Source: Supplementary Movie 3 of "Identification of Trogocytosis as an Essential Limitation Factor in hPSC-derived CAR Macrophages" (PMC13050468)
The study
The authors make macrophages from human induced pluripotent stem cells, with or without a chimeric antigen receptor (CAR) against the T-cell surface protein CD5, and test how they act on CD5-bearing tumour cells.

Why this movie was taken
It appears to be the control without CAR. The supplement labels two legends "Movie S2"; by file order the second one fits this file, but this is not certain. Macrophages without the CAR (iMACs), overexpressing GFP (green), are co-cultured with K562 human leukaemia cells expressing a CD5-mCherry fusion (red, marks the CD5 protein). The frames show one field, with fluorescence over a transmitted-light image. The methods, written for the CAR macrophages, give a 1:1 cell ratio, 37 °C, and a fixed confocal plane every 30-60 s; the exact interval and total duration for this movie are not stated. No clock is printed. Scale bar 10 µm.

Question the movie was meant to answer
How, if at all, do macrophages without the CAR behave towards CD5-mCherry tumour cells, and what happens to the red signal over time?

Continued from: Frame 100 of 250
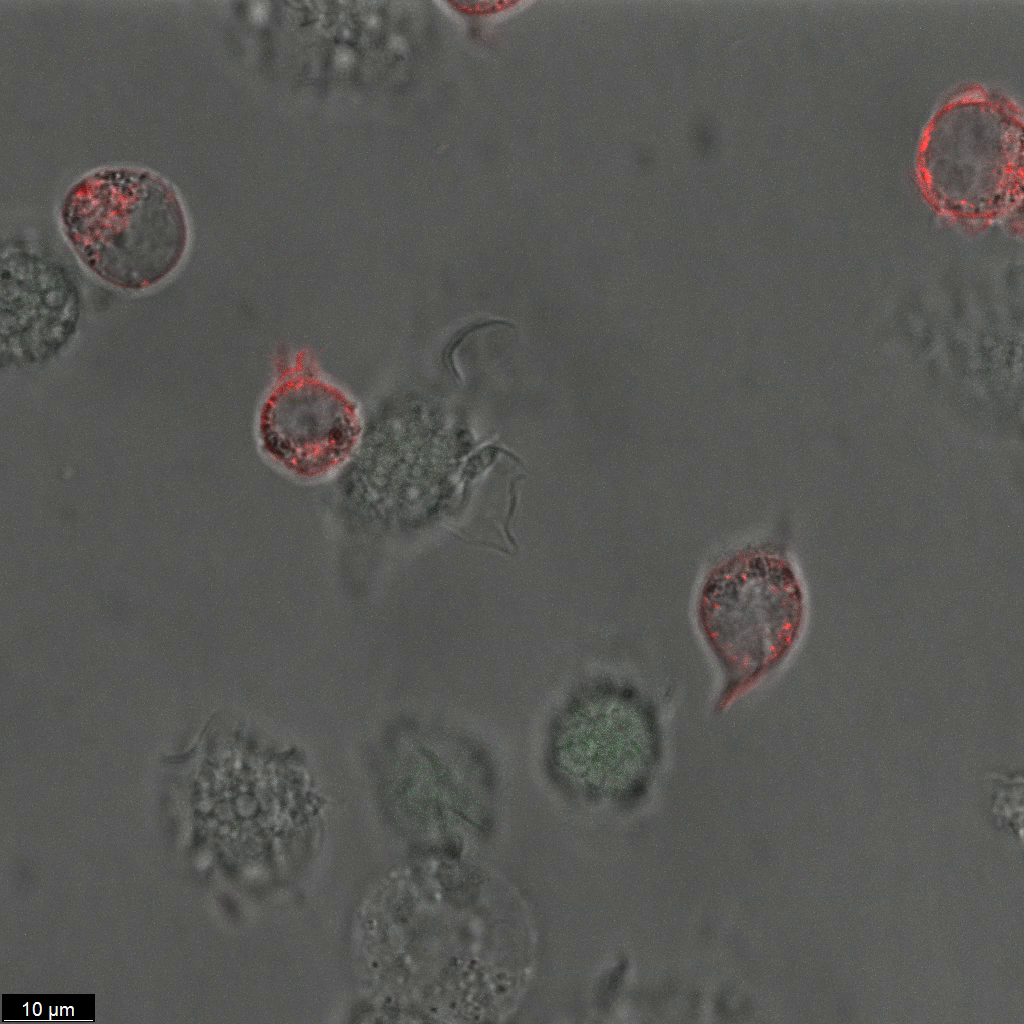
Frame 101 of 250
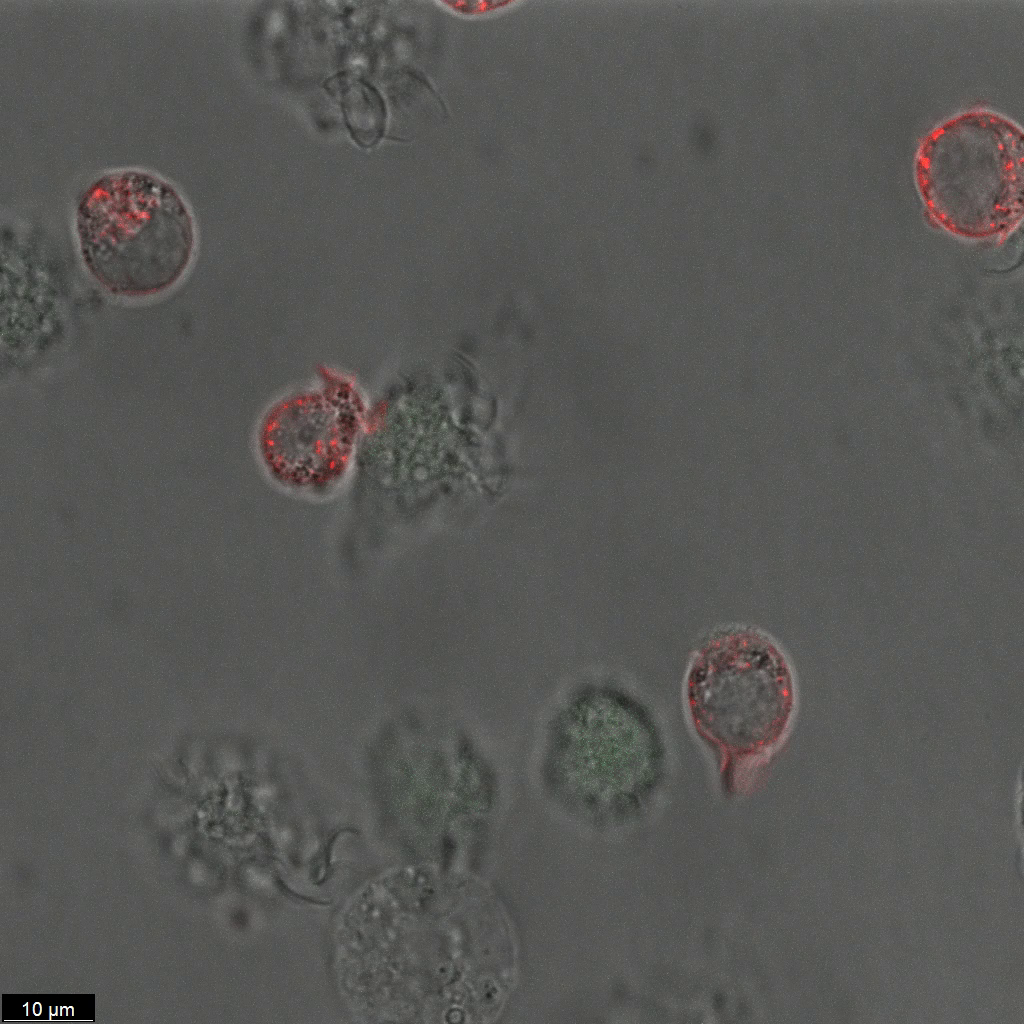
The retained K562 cell now places CD5-mCherry membrane directly onto the macrophage without CAR, the closest approach to CD5 transfer so far. Its tuft has shifted toward the contact, a granule-filled bulge has formed there, and a CD5-bearing flap about 2-3 µm long overlaps the macrophage's edge. The flap still seems joined to the K562 cell by a narrow neck, so it could be the K562 cell's own ruffle lying over its partner, or membrane gripped at the start of trogocytosis. One plane cannot show whether it is inside. The K562 body stays whole, and no macrophage cup surrounds it.

The macrophage's far-side sheets have shrunk or left focus, while two others put out curled ruffles without evident K562 contact, so such ruffling is probably baseline.

The wandering K562 cell moved about 8 µm in the direction of its tail, now a broad veil. This counts against crawling toward its blunt end: the "tail" may be a leading protrusion, though flow remains possible.

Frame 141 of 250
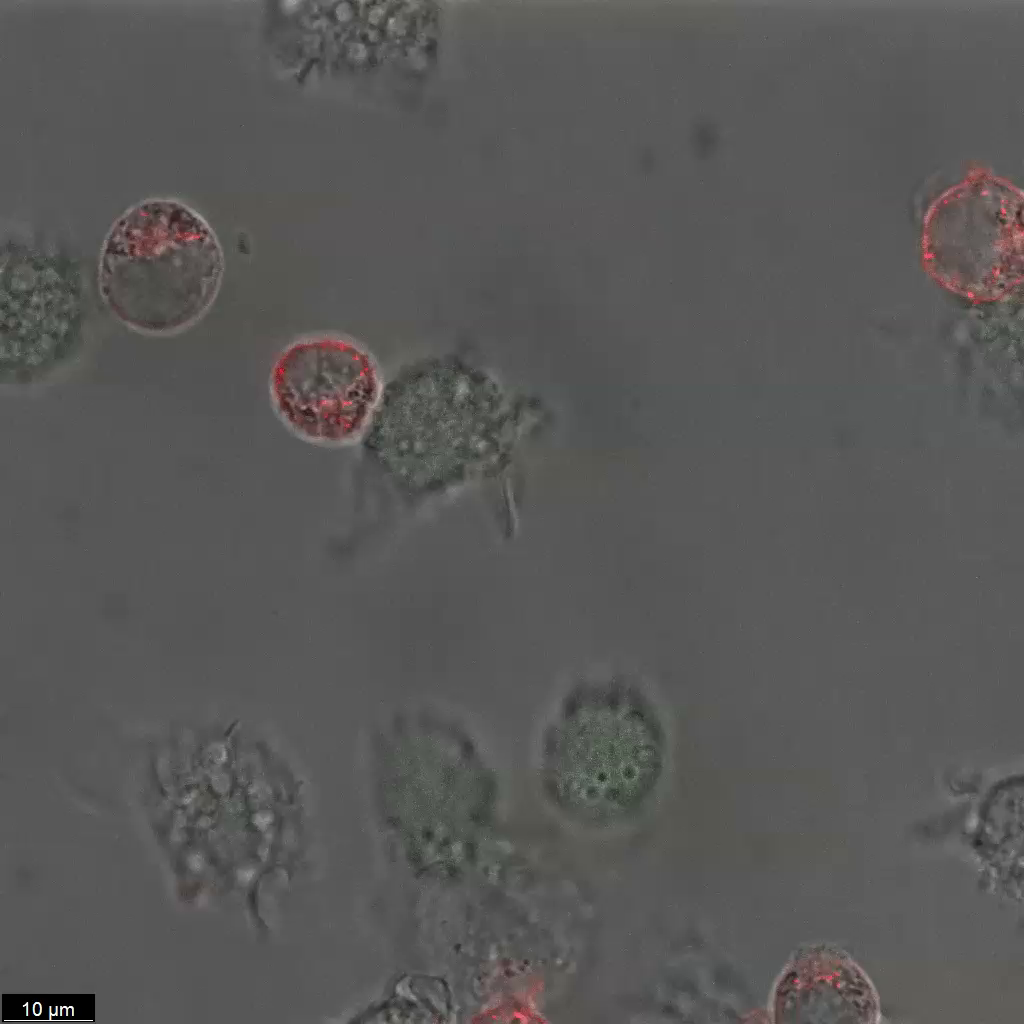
The retained K562 cell has reabsorbed the CD5-mCherry flap that lay over the macrophage without CAR: it shortened to a bulge at the contact, then the cell rounded up. No CD5 piece is visible in that macrophage, so the flap looks more like a K562 ruffle than trogocytosis. The K562 cell stays whole and has slid or rolled about 5 µm along the macrophage, which keeps remaking ruffles on its far side.

The wandering K562 cell met a process of the GFP-bright macrophage, then travelled on 9-12 µm per step, so contact again did not lead to capture. Its granules and a fringe of fine projections stay at the rear while CD5-bearing membrane extends mainly ahead. Rolling should have turned this arrangement over, so the cell is probably polarised and crawling; migrating T cells likewise carry endo-lysosomes at the rear [PMC13503823]. Sliding in a flow is not excluded.

At the opposite edge of the dish view, another K562 cell has entered and lays a CD5-rich sheet over a large, pale granular cell without GFP. Beside it, a macrophage only partly in view carries a small mCherry speck near the side facing that K562 cell. It could be a bitten-off piece or a loose fragment.

The K562 cell beside the field-edge macrophage now abuts it, unengulfed. The lower macrophage's mCherry spot dimmed and then returned at its margin, which favours an attached or internalised particle going in and out of focus.

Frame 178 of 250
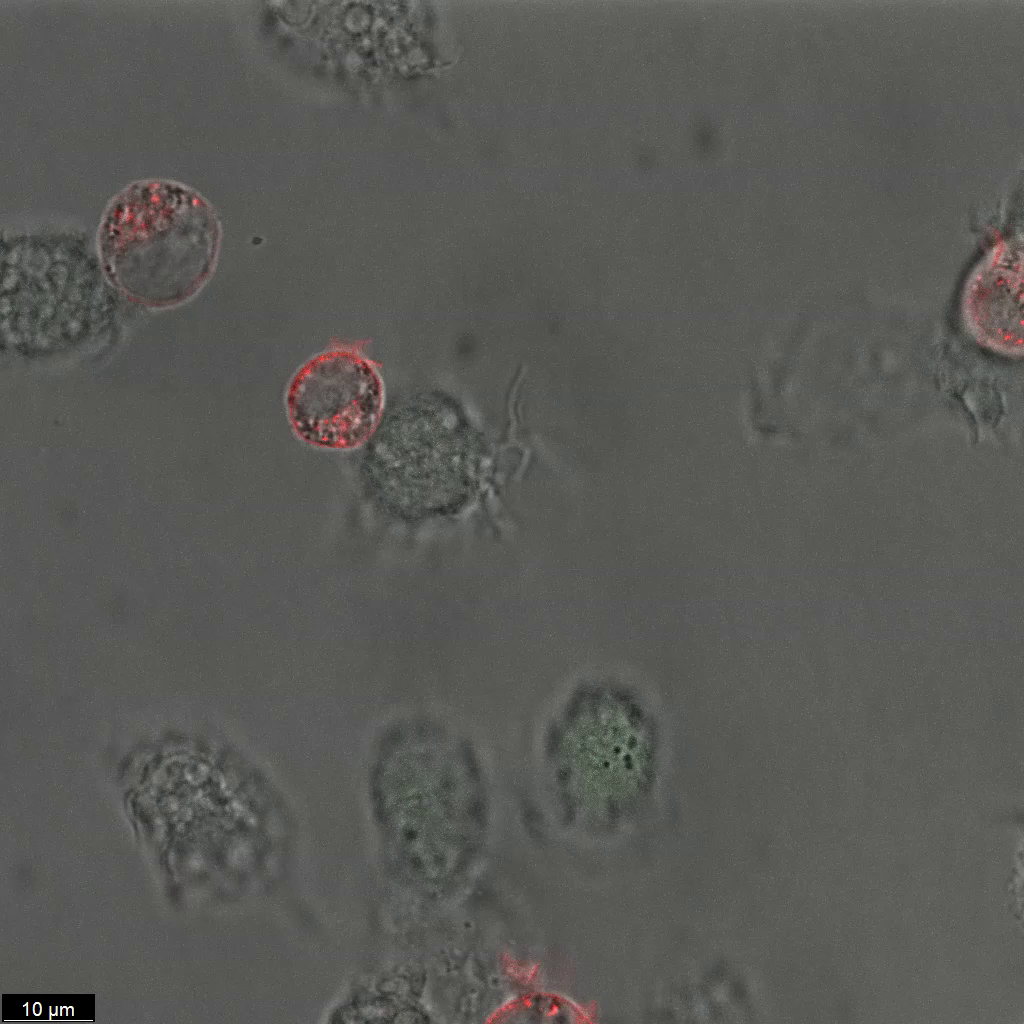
One macrophage without CAR may hold a little CD5. The macrophage at the field's margin beside the newly entered K562 cell shows an mCherry-bearing speck about 2 µm wide among its granules at two successive time points, 5-10 µm from the K562 cell, then only a trace. Between steps the signal lies progressively farther from the K562 cell, which would fit a bite carried inward, but particles cannot be tracked across such steps and earlier debris uptake would look the same. That K562 cell stays whole and keeps throwing out CD5-rich sheets. The wandering K562 cell has left the view.

No contact visibly completes engulfment. The left-hand macrophage has closed on the K562 cell whose CD5-mCherry was mostly internal, first through a process and then flush. That cell stays whole, its puncta still beside the probable nucleus.

The retained K562 cell first pressed a broader face against its macrophage, then rounded to a smaller contact with a CD5-rich tuft on its free side, while the macrophage's curled processes switched to its far side. This looks like undirected ruffling rather than a cup. At the other field edge, macrophage ruffles lie on two sides of a K562 cell; partial cupping is possible, but the rest is out of view.

The lower macrophage's spot has lost most of its mCherry signal, although a dark body remains at about the same margin, so defocus or fading is likelier than the particle leaving.

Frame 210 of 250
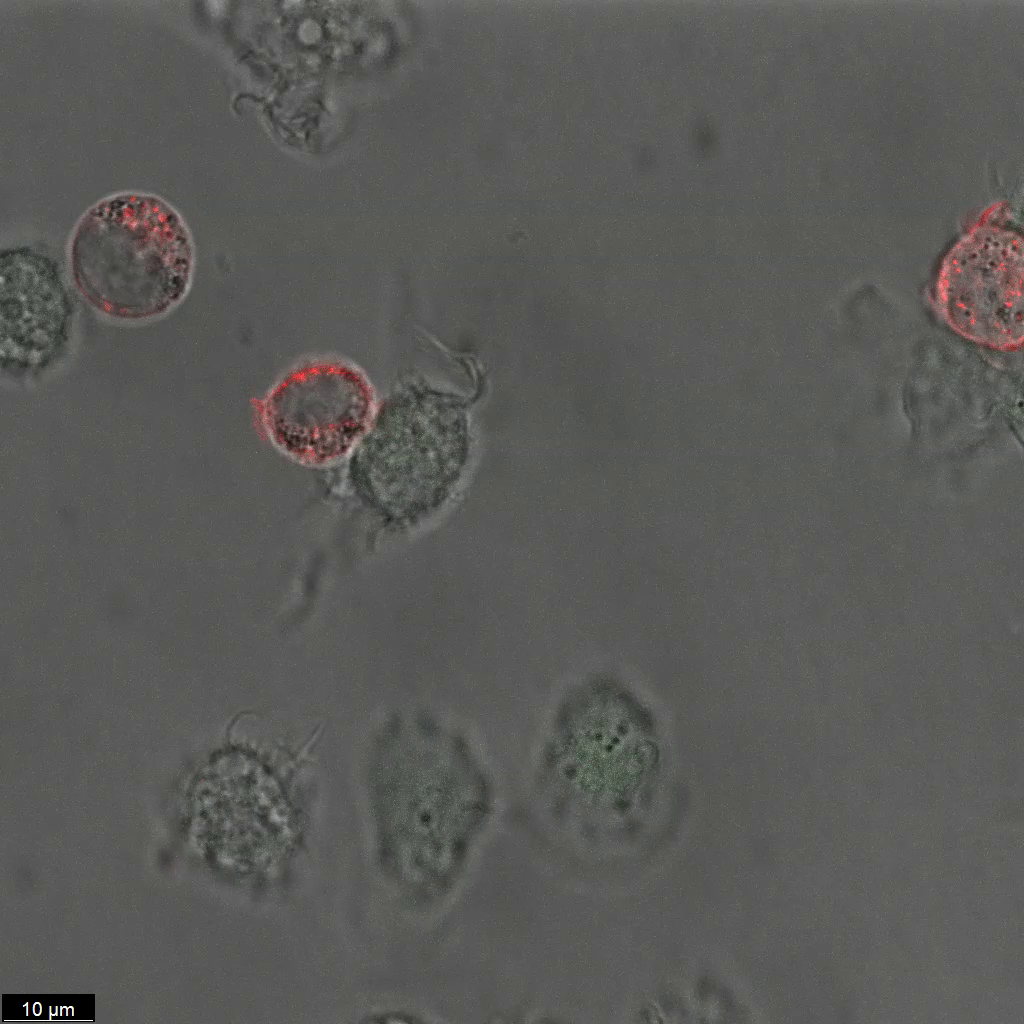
The macrophages without CAR still hold K562 cells without committing to uptake, and one contact is loosening. The left-hand macrophage edge has drawn back about 5 µm while its K562 partner followed only about 3 µm, leaving them barely touching. I had noted that this contact closed; it now looks weak. That K562 cell's internal CD5-mCherry puncta have swung to the side away from the macrophage, by rotation or organelle rearrangement, so its CD5 stores are not polarised toward the contact.

The retained K562 cell stretched along its macrophage into a teardrop with a CD5-rich tip, shortened at the next step, then rounded with a tuft on its free side. It was not torn, so this fits its own actomyosin-driven shape change. The macrophage's curled processes moved around its edge, and one small lobe now lies beneath the contact, probably probing.

The field-edge K562 cell is more fully in view, largely uncovered on its exposed side, which weakens the partial-cup reading. The K562 cell beside the speck-bearing macrophage threw out two long CD5-rich spikes, then left the view, and so little of that macrophage remains visible that its possible CD5 content cannot be followed. CD5-mCherry persists in all three K562 cells still visible, with no obvious piece inside the other macrophages.

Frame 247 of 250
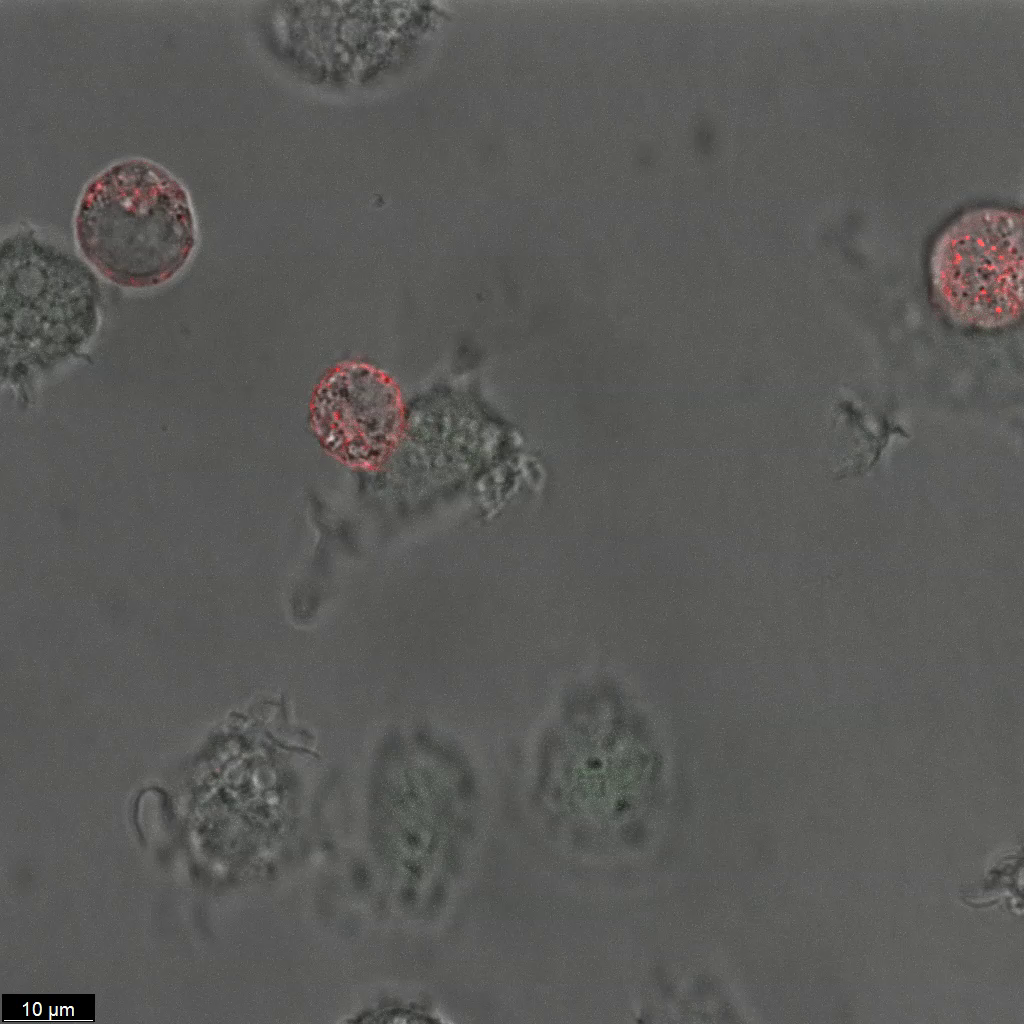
The macrophages without CAR end the movie near frame 250 still adhering to K562 cells, with no engulfment seen. My reading that the left-hand contact was loosening was premature: that macrophage has spread about 3 µm and now lies flush against its partner, so the contact is weak but re-forms. The K562 cell stays round, with no cup around it.

The retained K562 cell briefly grew a CD5-mCherry-bearing spike, withdrew it, and shifted about 4 µm with its macrophage. It now slightly overlaps the macrophage's edge, but most of its outline stays free. The macrophage's ruffles keep changing sides and end mostly away from the contact, beside a long trailing process, which fits baseline exploration.

The field-edge K562 cell's CD5 rim weakened, returned, then disappeared, leaving puncta; with its altered halo, this is probably a focal change rather than CD5 loss or internalisation. No CD5 piece is evident in the macrophages holding K562 cells. When the partly visible macrophage at the field's margin came back into view, however, one time point again showed a small mCherry speck among its granules, with no K562 cell then in view beside it, so out-of-focus light from a neighbour explains it poorly. Whether it was bitten off a living cell or taken up as debris is not shown.

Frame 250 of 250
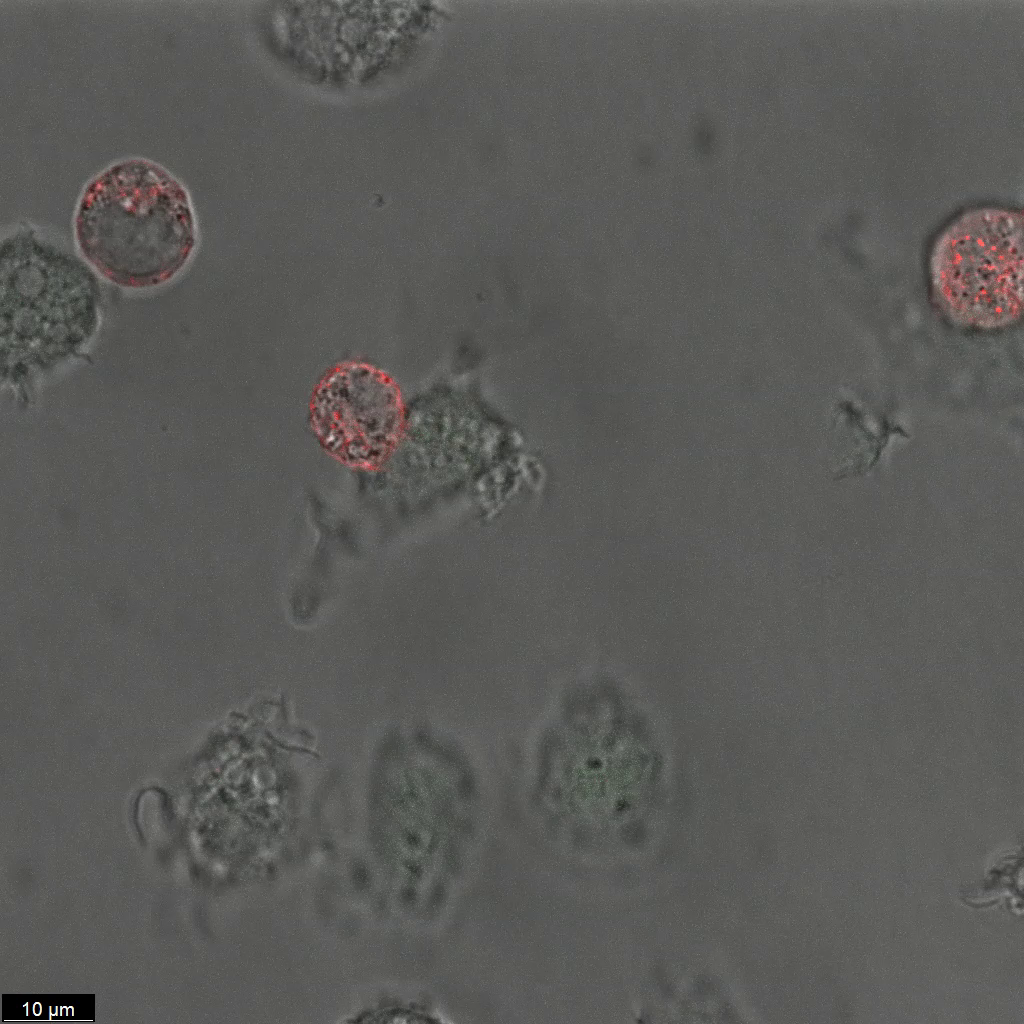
The macrophages without CAR and the K562 cells do nothing new here: both central and left-hand contacts, the CD5-mCherry rims and even individual puncta are unchanged, so this is again one recorded time point held on screen, not a settled contact.

The movie therefore closes on adhesion without whole-cell uptake. The retained K562 cell remained attached to its macrophage at the recorded steps, yet ends whole, with CD5 around its rim and no obvious build-up or gap at the contact. This suggests that general adhesion, perhaps through integrins, can hold the cells together without triggering a sustained phagocytic cup. Inhibitory signals or too little activating input could explain that restraint, but neither is measured here. The small mCherry speck in one macrophage leaves minor, CAR-independent uptake open.

If the 30-60 s interval applies, 25 time points span only some 12-25 minutes, so slower uptake could be missed. Even macrophages with a phagocytic CAR against CD19 ate only about 2 whole lymphoma cells per 100 macrophages in 4-8 hours, although most took bites within 90 minutes [PMC6008046]. Missing bites would therefore say more about the CAR than missing whole-cell uptake.

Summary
Macrophages without the CAR probe K562 cells with mobile ruffles and hold some of them, but no contact progresses to visible engulfment. At frame 1, one macrophage touches two K562 cells. One becomes pointed at the contact (frame 11), then rounds up. The other is apparently released whole by frame 48 and, if tracking is correct, wanders past another macrophage and out of view after frame 141. It keeps its granules at the rear over frames 101-141, so it is probably crawling rather than rolling. The retained cell forms and withdraws CD5-mCherry-bearing protrusions. A possible partial cup beneath it (frame 71) is gone by frame 91, and a CD5-bearing flap over the macrophage (frame 101) is later reabsorbed. The left-hand macrophage loosens its contact with another K562 cell (frame 210), then spreads back against it (frame 247). A macrophage partly in view at the field's margin shows a small mCherry speck from frame 141 to about 171, beside a K562 cell, and again at frames 231-240. At frame 250, the retained cell is still attached and whole. Weak adhesion without enough activating input probably explains this; integrins or inhibitory signals are untested possibilities. The 25 distinct time points, each held for ten frames, would cover 12-25 minutes if the stated interval applies.

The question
The movie answers the question partly. Without the CAR, macrophages touch, hold and sometimes lose K562 cells, without whole-cell uptake: frames 1, 48, 71, 101 and 250 show the main steps. A legend that probably belongs to this movie says the cells have no interaction; contact clearly occurs, so "no sustained uptake" is closer. CD5-mCherry shifts between the rim, protrusions and internal puncta. In the two K562 cells followed throughout, total in-plane signal ends about one-third and one-sixth lower, without any gain in the left-hand macrophage, so bleaching or focus is likelier than transfer. The exceptions are the specks in the margin macrophage and a fading spot at the lower macrophage; either could be debris taken up earlier or a small bite. In the paper's two CAR movies, by contrast, several macrophages contain many mCherry-bearing puncta, and some appear to hold large CD5-bearing bodies, but display settings and co-culture times may differ. One plane, few cells and a short or unknown duration cannot exclude small bites or later uptake.

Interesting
1. The retained K562 cell often places its CD5-rich tuft away from the macrophage (frames 71, 91, 178). This may be contact-induced polarity or a uropod-like membrane store. Confidence is low to moderate, because unattached K562 cells also ruffle and frame 101 is an exception. Actin imaging in 3D, comparing K562 cells alone and in contact, would test it.

2. K562 cells differ in CD5 placement: the left-hand cell is mostly internal at frame 1, with a more visible rim at frame 250. Trafficking could limit the CD5 available to a CAR. Variation is clear, but a change over time is uncertain because of focus. Surface antibody labelling, Golgi and endosome markers and z-stacks would test it.

3. The margin macrophage's mCherry speck (frames 141-171 and 231-240) may be CAR-independent trogocytosis or scavenged debris. Its presence is fairly clear, since other macrophage interiors here stay near background; its origin is a guess. Low cortical tension in a target favours trogocytosis of antibody-coated cells [PMC12716991], and these K562 cells shed and remake folds freely. Z-stacks centred on such contacts, a lysosome marker, and macrophages given only K562-conditioned medium would separate the two.

